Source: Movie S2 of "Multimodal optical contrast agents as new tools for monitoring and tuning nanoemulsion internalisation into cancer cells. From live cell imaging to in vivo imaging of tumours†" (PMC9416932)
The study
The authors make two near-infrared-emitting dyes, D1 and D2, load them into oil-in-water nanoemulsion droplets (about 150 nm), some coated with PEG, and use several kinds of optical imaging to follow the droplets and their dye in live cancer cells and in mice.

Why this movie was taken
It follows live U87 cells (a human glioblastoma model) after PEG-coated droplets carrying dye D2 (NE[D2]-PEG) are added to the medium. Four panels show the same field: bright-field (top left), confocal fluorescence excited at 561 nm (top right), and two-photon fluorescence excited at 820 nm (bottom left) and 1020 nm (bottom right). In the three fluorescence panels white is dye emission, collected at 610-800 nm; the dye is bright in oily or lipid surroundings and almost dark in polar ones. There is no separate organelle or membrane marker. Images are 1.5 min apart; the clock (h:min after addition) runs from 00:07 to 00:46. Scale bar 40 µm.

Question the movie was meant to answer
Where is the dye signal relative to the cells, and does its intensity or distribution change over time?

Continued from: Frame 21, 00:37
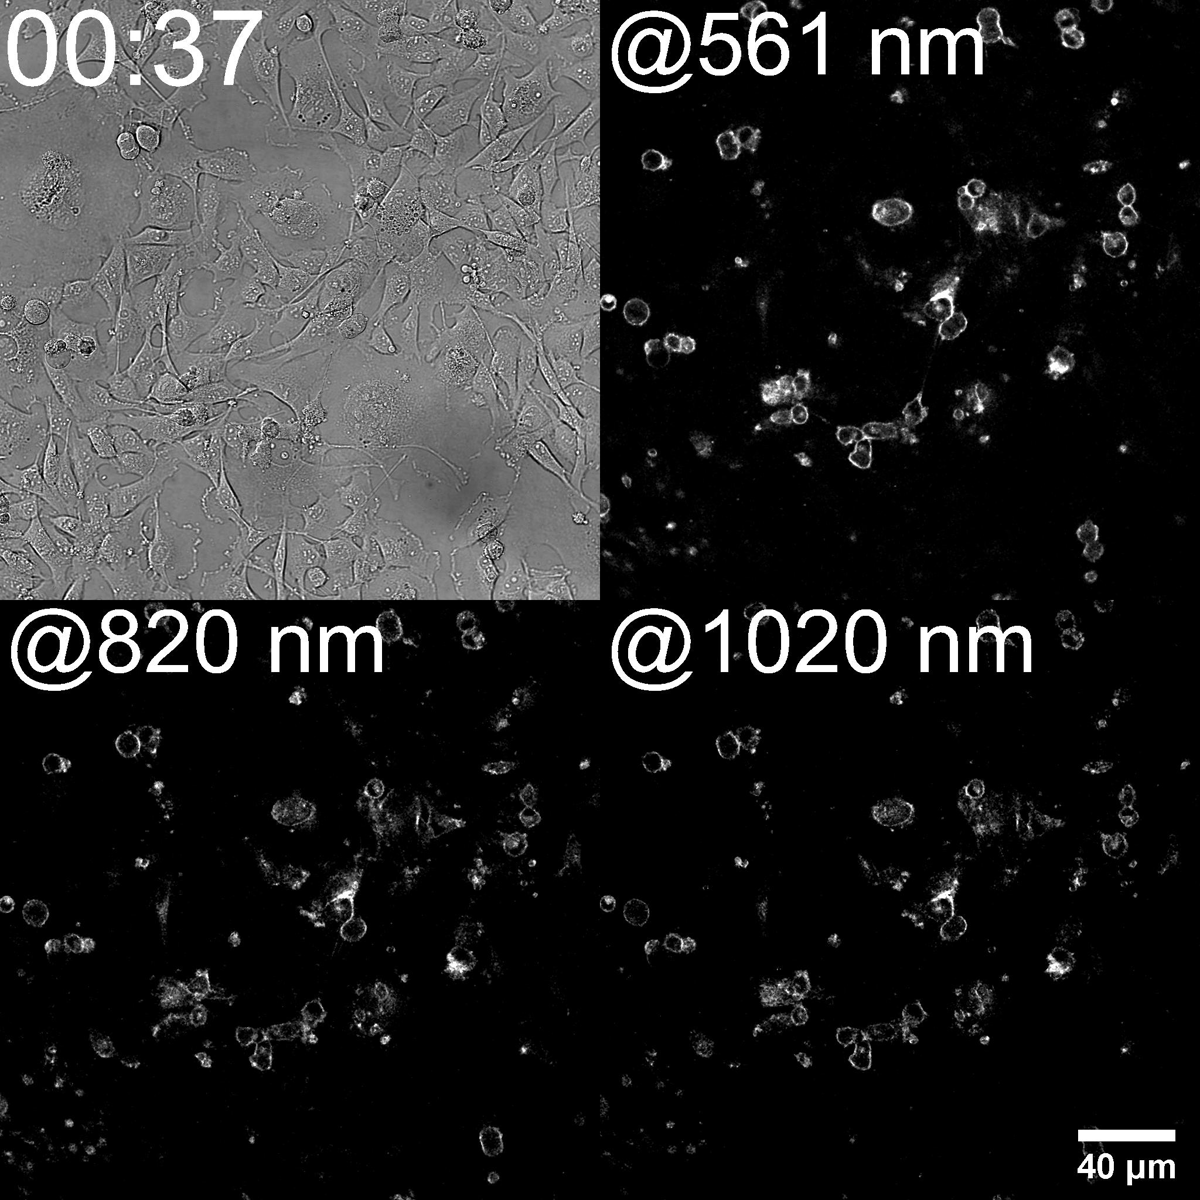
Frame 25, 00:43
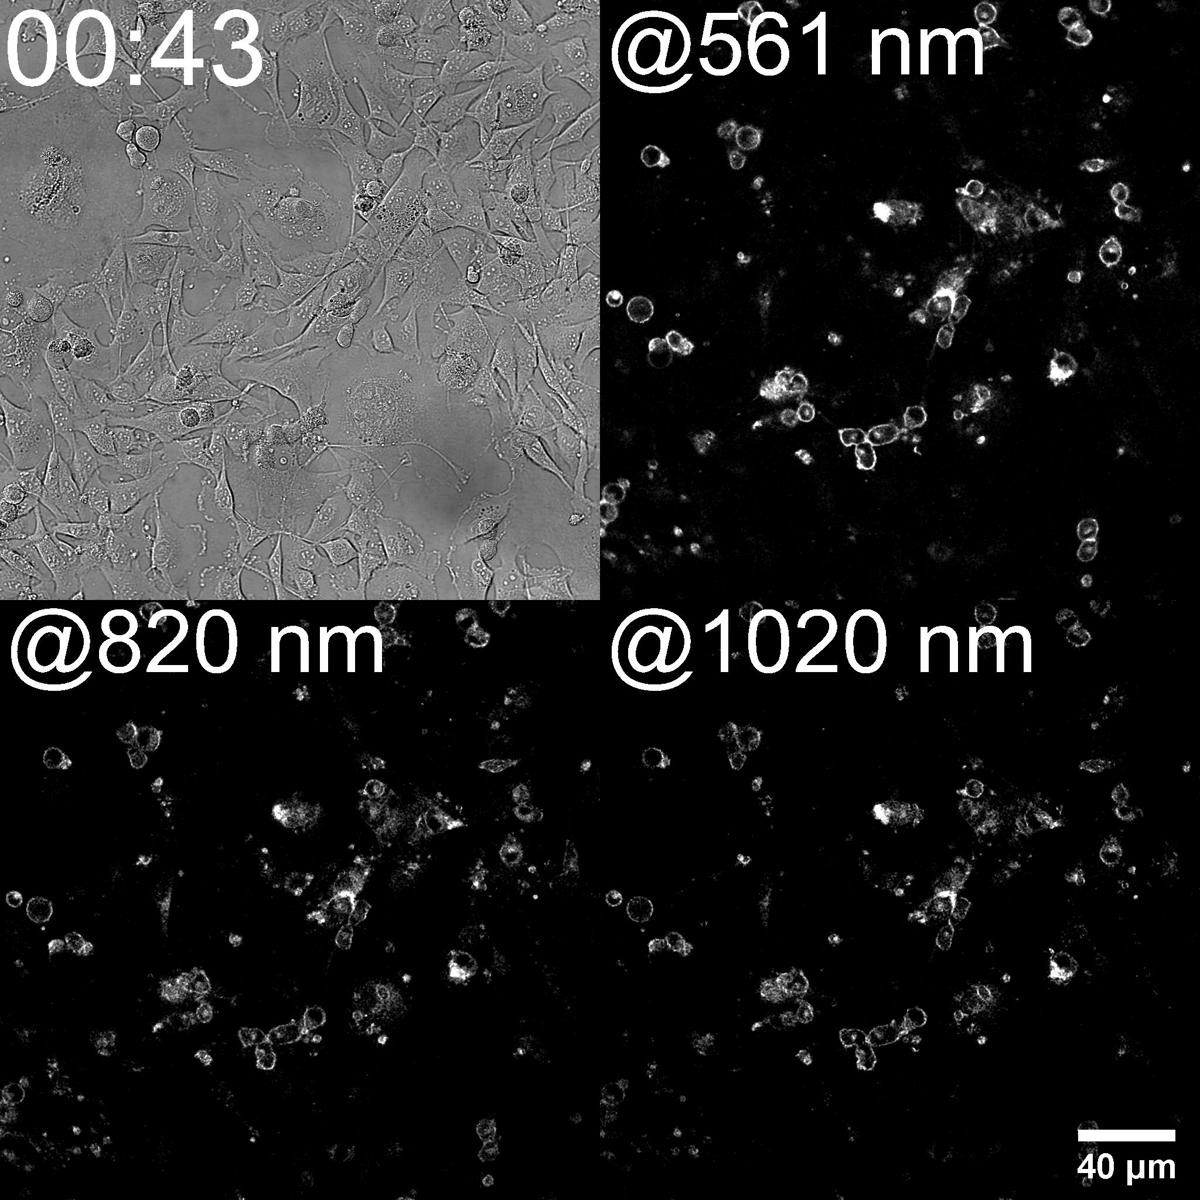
Several rounded U87 cells complete division with D2 already in their surfaces. The lower-right pair rounds up by 43 min, with a bright labelled boundary where two membranes lie against each other. The upper-left cell separates into two ringed bodies by 38-40 min, and bright-field shows a compact mass in each at 38 min, probably chromosomes. In the central chain, the cell that earlier carried a metaphase-like band divides into two rings at 38-40 min. Mitotic cells round up and stand tall, so this optical section probably over-represents them. As the central daughters separate, the D2-lined strand between them and the lower cell of the chain thins and begins to break.

The capped cell regains its D2 cap from 40 min, bright under all three excitations by 43 min. Its loss and return fit reversible membrane folding better than steady uptake, though movement through focus is possible.

Rims still dominate, but dye is now probably inside several cells. The three lobes of the largest cell each develop a compact internal spot, brightening to 43 min, and spots appear in both lower-right daughters after they separate. Endosomes gathered near the nucleus are a good candidate: in other cells, membrane recycling falls in mitosis and surface area recovers during cytokinesis (PMC2198941). Lipid droplets or membrane infoldings are not excluded.

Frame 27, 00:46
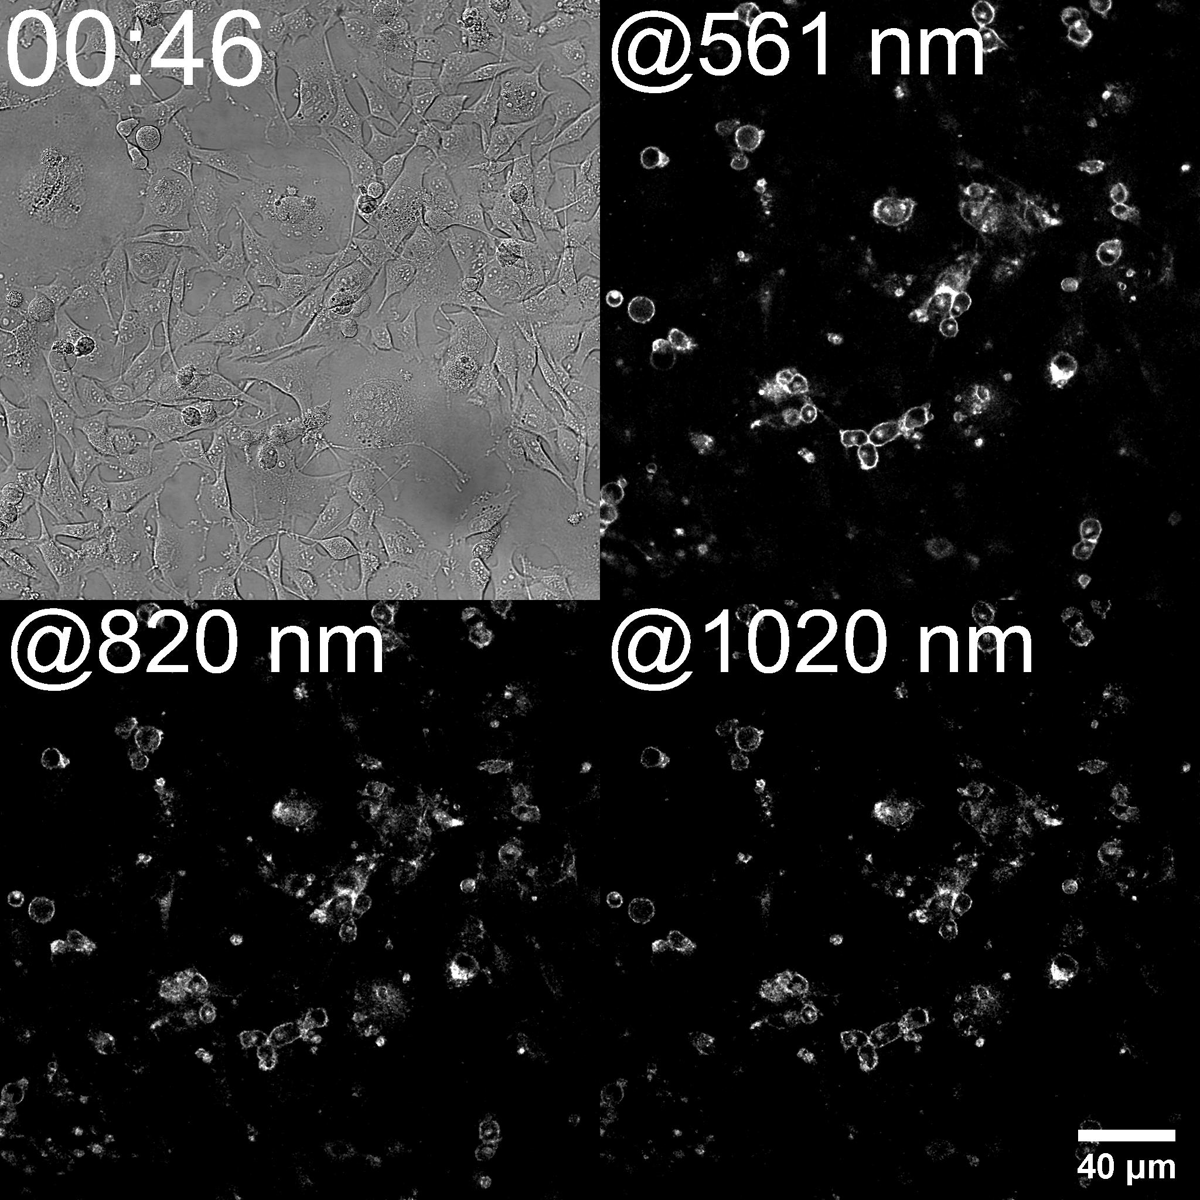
U87 cells end the movie still gaining D2, with the rims of cells labelled early now nearly steady. Signal over the whole field rises by about a tenth in these 3 min at 561 nm, as fast as before, while the tracked rims change by only a few percent. The added signal therefore comes mainly from other places: cell interiors, folded membrane and surfaces newly reaching the optical section. Small spots persist inside the lobes of the largest cell and brighten in the lower-right daughters, and are clear in both daughters of the central chain. They recur between frames, so they are unlikely to be noise and may mark dye in endosomes or lipid droplets. A round cell near the left margin keeps a dim interior, so entry, if real, is uneven.

The granular cell loses its bright cap again. The cap persists at 44 min, but by 46 min the 561 nm view shows a closed oval rim with internal spots. Some cap remains at 820 and 1020 nm, probably because the excitations were recorded in sequence. This second loss fits membrane repeatedly folding and flattening, although focus shifts could contribute. Only a remnant of the strand below the central daughters is left.

Overall, D2 labels surfaces within minutes and brightens there, while internal signal is later, smaller and uneven at 46 min.

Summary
D2 is bright in lipid and almost dark in water, so its signal marks where dye sits in a lipid-like environment: either cell membranes or oil droplets attached to them. At 7 min, U87 cells show faint, continuous rims around nearly dark interiors. Rims labelled from the start become about two and a half to three times brighter by 19 min, then gain slowly. Signal over the whole field keeps rising steadily to 46 min, as more cells, folded membrane and cell interiors become labelled. The simplest explanation is that dye leaves the droplet oil and partitions into the plasma membrane within minutes; surface-bound droplets remain possible. Haze and small spots appear inside a few cells by 25-31 min and in more from 37 min, consistent with endocytosis or transfer to internal lipid, but some could be membrane folds.

Meanwhile several cells divide. A metaphase-like band crosses one cell in the central chain at 16-23 min, and it splits at 38-40 min. The upper-left and lower-right rounded cells split at about 37-38 min. The largest rounded cell furrows at 25-26 min and probably divides into three. D2 follows the outlines throughout. Most flat cells stay dim, probably because the optical section passes above them.

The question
The movie answers partly. D2 lies mainly at the cell periphery throughout, and its signal increases: compare the thin rims at 7 min with the brighter, more complete ones at 19 and 31 min. From 7 to 46 min the field signal at 561 nm rises roughly sixfold, mostly because more area is labelled. Distribution changes modestly, as haze and spots join the rims in some cells at 37 and 46 min, while a round cell near the left margin keeps a dim interior. All three excitations agree on this pattern. The movie cannot prove plasma-membrane insertion, distinguish released dye from intact droplets, or identify internal spots, because there is no membrane or organelle marker and only one optical section. Cells moving through that section, and display clipping in the brightest late structures, prevent a true uptake rate from being read.

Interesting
The granular cell's D2 cap is present at 31 min, gone at 37, back by 43 and lost again at 561 nm by 46; the first loss and return occur under all three excitations. This could be cyclic membrane ruffling or blebbing driven by the cortex. Confidence is moderate, since focus shifts could mimic it. Fast z-stacks with an actin reporter, with and without blebbistatin, would test it.

A thin D2-labelled strand in the central chain is present from the first frames, stretches while one cell rounds and moves away, thins by 37 min and leaves only a remnant at 46. It predates that cell's division, so it is not the bridge from that division; a drawn-out cell process or retraction fibre is most likely, and a nanotube or older bridge is possible. Actin, tubulin and midbody markers would separate these.

The largest cell was about 13 µm across, against about 9 µm for other rounded cells, and gave three similar bodies. A tripolar division of a polyploid cell is the best reading, with moderate confidence. H2B and tubulin reporters would test it.

In those three bodies and in the lower-right and central daughters, a compact internal spot becomes clear around or after separation. Dye carried inward and gathered in recycling endosomes is a guess; Rab11 and lipid-droplet markers would test it.

One cell near the left margin balloons into a clear D2-lined bubble at 29-31 min, probably dying. Stress from dye, droplets or light cannot be judged without annexin V and unlabelled, minimally lit controls.

